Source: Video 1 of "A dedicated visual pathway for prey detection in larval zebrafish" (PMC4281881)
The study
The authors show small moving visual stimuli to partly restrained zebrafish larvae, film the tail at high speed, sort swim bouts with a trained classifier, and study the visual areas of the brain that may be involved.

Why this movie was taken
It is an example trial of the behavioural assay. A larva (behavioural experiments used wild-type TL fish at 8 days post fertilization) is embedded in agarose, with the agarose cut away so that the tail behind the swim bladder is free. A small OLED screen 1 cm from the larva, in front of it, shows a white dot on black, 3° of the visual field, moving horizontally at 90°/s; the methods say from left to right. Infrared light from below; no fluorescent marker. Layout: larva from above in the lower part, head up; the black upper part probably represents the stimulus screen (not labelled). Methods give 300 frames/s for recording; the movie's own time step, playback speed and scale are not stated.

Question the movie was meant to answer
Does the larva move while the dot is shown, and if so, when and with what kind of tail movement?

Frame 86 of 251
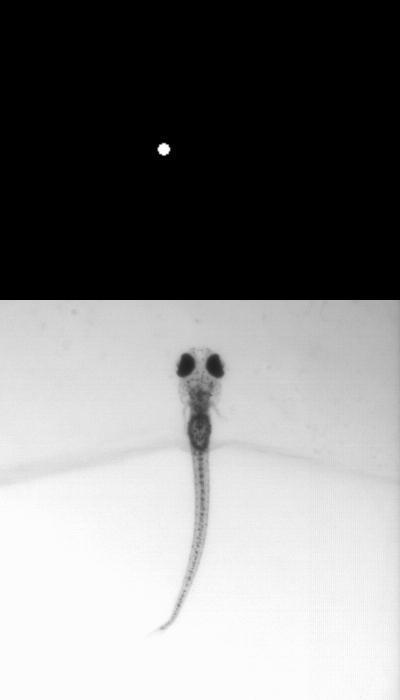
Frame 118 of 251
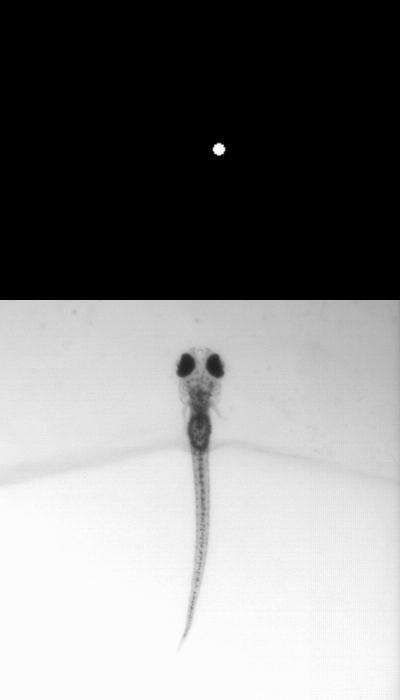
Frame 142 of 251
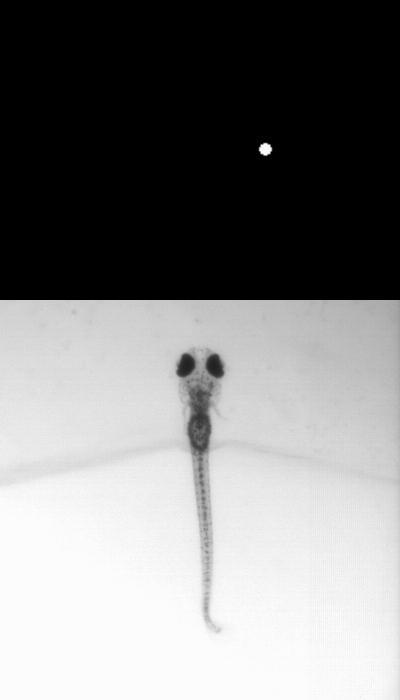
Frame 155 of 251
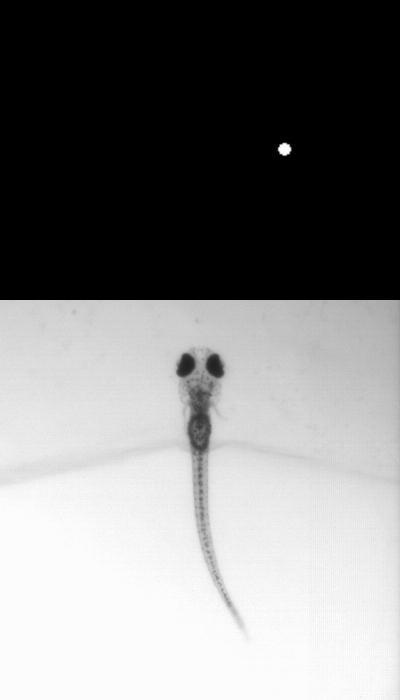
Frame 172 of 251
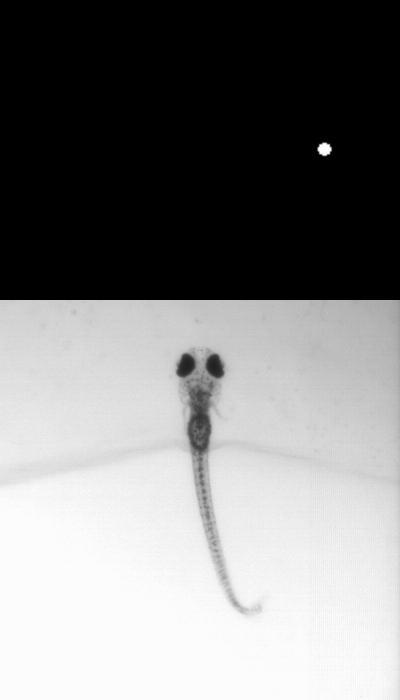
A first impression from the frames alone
Bending switches from left to right after the dot crosses the midline, within one continuous episode. Seen: the leftward curve weakens through frames 108-122, the tip points right at 129, and the tail is right of the axis by 155. The dot crosses near frame 106. Inference: the reversal lags the crossing by about 60 ms, less than the roughly 100 ms first latency. A primed circuit, anticipation of the path, or a scheduled counter-turn could explain this. Restarting an ongoing motor state may simply be faster than starting from rest.

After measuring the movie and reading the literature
Fish's tail bend switches sides following a dot
In one trial of one head-fixed fish larva shown a dot sweeping from left to right, the tail first bent left, relaxed while the dot was still on the left, and then began a separate, stronger, right-biased swim about 50 ms after the dot reached straight ahead; whether the dot caused the change of side could not be tested.

The claim rests on one reversal in one trial of one larva. The tests that would decide its cause, such as stopping, hiding or reversing the dot, cannot be run on this movie, and the only other movie shows no behaviour.

A larva held by the head sees a small bright dot sweep from left to right. The first reader saw the tail bend left, then swing right soon after the dot passed straight ahead, and read this as a fast switch inside one continuous episode.

The change of side is seen. I traced the tail in every frame; noise at rest is 0.03 px, against excursions from -57 to +101 px near the tip. The head stays still. The dot's steps fix the clock at 300 frames/s. The dot is shown at the midline in frames 106-110.

Two parts of the description change. First, the left bend peaks at frame 62 and declines from there, 147 ms before the crossing. Second, tail activity falls into groups: 38-67, a weak burst at 93-105, and a strong 30 Hz swim from 122, with or without smoothing at one threshold. Other thresholds give two bouts, and the tail drifts without straightening in the gaps, so the division is good but not absolute. The right phase is a right-biased swim, not a mirror-image J-turn.

The reversal is thus better described as the start of a new bout about 53-57 ms after the dot reaches the midline. Comparing this with the first latency of 103-113 ms is not like with like: the dot had been in view for 333 ms, and converged eyes see past the midline (inference; overlap not measured). Anticipation is not required, nor excluded. The right eye converges first and the left eye turns inward later, at all four thresholds tried, in line with a known rule; but the left eye drifts gradually, with no step at the crossing.

Against a visual cause: the dot moves at constant speed, and a line in time fits the tail as well as delayed dot position. Inside the last swim a time-locked saturating curve fits slightly better at two of three tail points. A built-in counter-turn remains possible.

The source paper reports J-turns to dots on either side but not this reversal; its plotted J-turn never crosses baseline, and its model shows one side only. Trivedi and Bollmann showed chained, target-directed swims in tethered larvae, including targets carried across the midline, with much longer intervals. Prediction of crossings is known in free larvae. What is left is a short gap and a growing bias in one trial: a lead, not a finding.

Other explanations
1. Fixed counter-turn or time-locked motor sequence after the first bout: not excluded. For: a line in time fits equally (R2 0.915-0.976 over 65-215), and inside the last bout a saturating time course fits slightly better than delayed dot position at 80% and 92% length (0.934 v 0.928; 0.952 v 0.929; one more parameter). Weakly against: cycle means grow to a maximum in 224-235 and fall in the following cycle, after the dot leaves at 212, though a bout may end for other reasons. Likelihood 0.17.
2. True anticipation of the crossing: for: relaxation and the weak second burst begin before the crossing; prey-velocity prediction is known in free larvae, and the tail is less left by 122 than simple decay predicts. Against: the early return is roughly matched by decay with time constant about 150-175 ms. Likelihood 0.1.
3. Unrelated spontaneous swim or struggle: for: large late tail beat. Against: one-sided bias, eyes stay converged; the paper's example spontaneous swim alternates around the axis. Likelihood 0.07.
4. Artefact (drift, splice, frame rate, tracking): against: checks. Panel-to-camera synchrony and screen delay are undocumented, so absolute lags may be off by a display step or more. Likelihood 0.01.
5. Primed circuit or faster restart: compatible with the preferred reading, untestable here; later reaction times can shorten in an expectation window.

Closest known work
Nearest: PMC3650304 (Trivedi and Bollmann 2013; opened). Tethered larvae swim toward a peripheral target, which is then placed near the midline and carried into the contralateral field, evoking a second target-directed swim; asymmetry scales with target angle on a 28.2 Hz beat; responses are faster in an expected window. Differs: minimal mean inter-bout interval 442 ms in the update-position test and reaction times of 318-622 ms with 20-30 deg/s second stimuli, against gaps of about 57-87 ms here with an open-loop 90 deg/s dot. Left as new: only the short gap and a bias that grows during one swim, in one trial.
PMC4386024 (Bianco and Engert 2015; opened): tethered larvae, spots swept 200 deg; target-directed turns, larger nasal rotation of contralateral eye. Mid-trial side change not in passages read.
PMC5034285 (Jouary 2016; opened): orientation of tail oscillations can change during a first bout in the optomotor response; delayed feedback impairs virtual prey capture.
PMC6930116 (Bolton 2019; opened): free larvae turn opposite to a prey 0-5 deg to one side that is moving toward the midline; anticipation known.
PMC7550190 (opened): J-turns centre prey, convergence gives binocular overlap; no midline-switch test in passages read.

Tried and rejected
First tail and eye run used a wrong start point and was discarded; redone correctly. Change-point fits: broken line at frame 129 (80% length) or 114 (92%), best step at 173 or 146, so averaged deflection gives no stable switch time. Delayed-azimuth model not better than a line in time. Decay as proof of passive relaxation rejected: a line fits slightly better at 80% length, and the tail is less left than predicted by 122. Bout onset of 116 came from smoothing; raw onset is 122-123. Eight literature searches showed no paper reporting this within-trial reversal at this lag; open PMC titles and abstracts only.

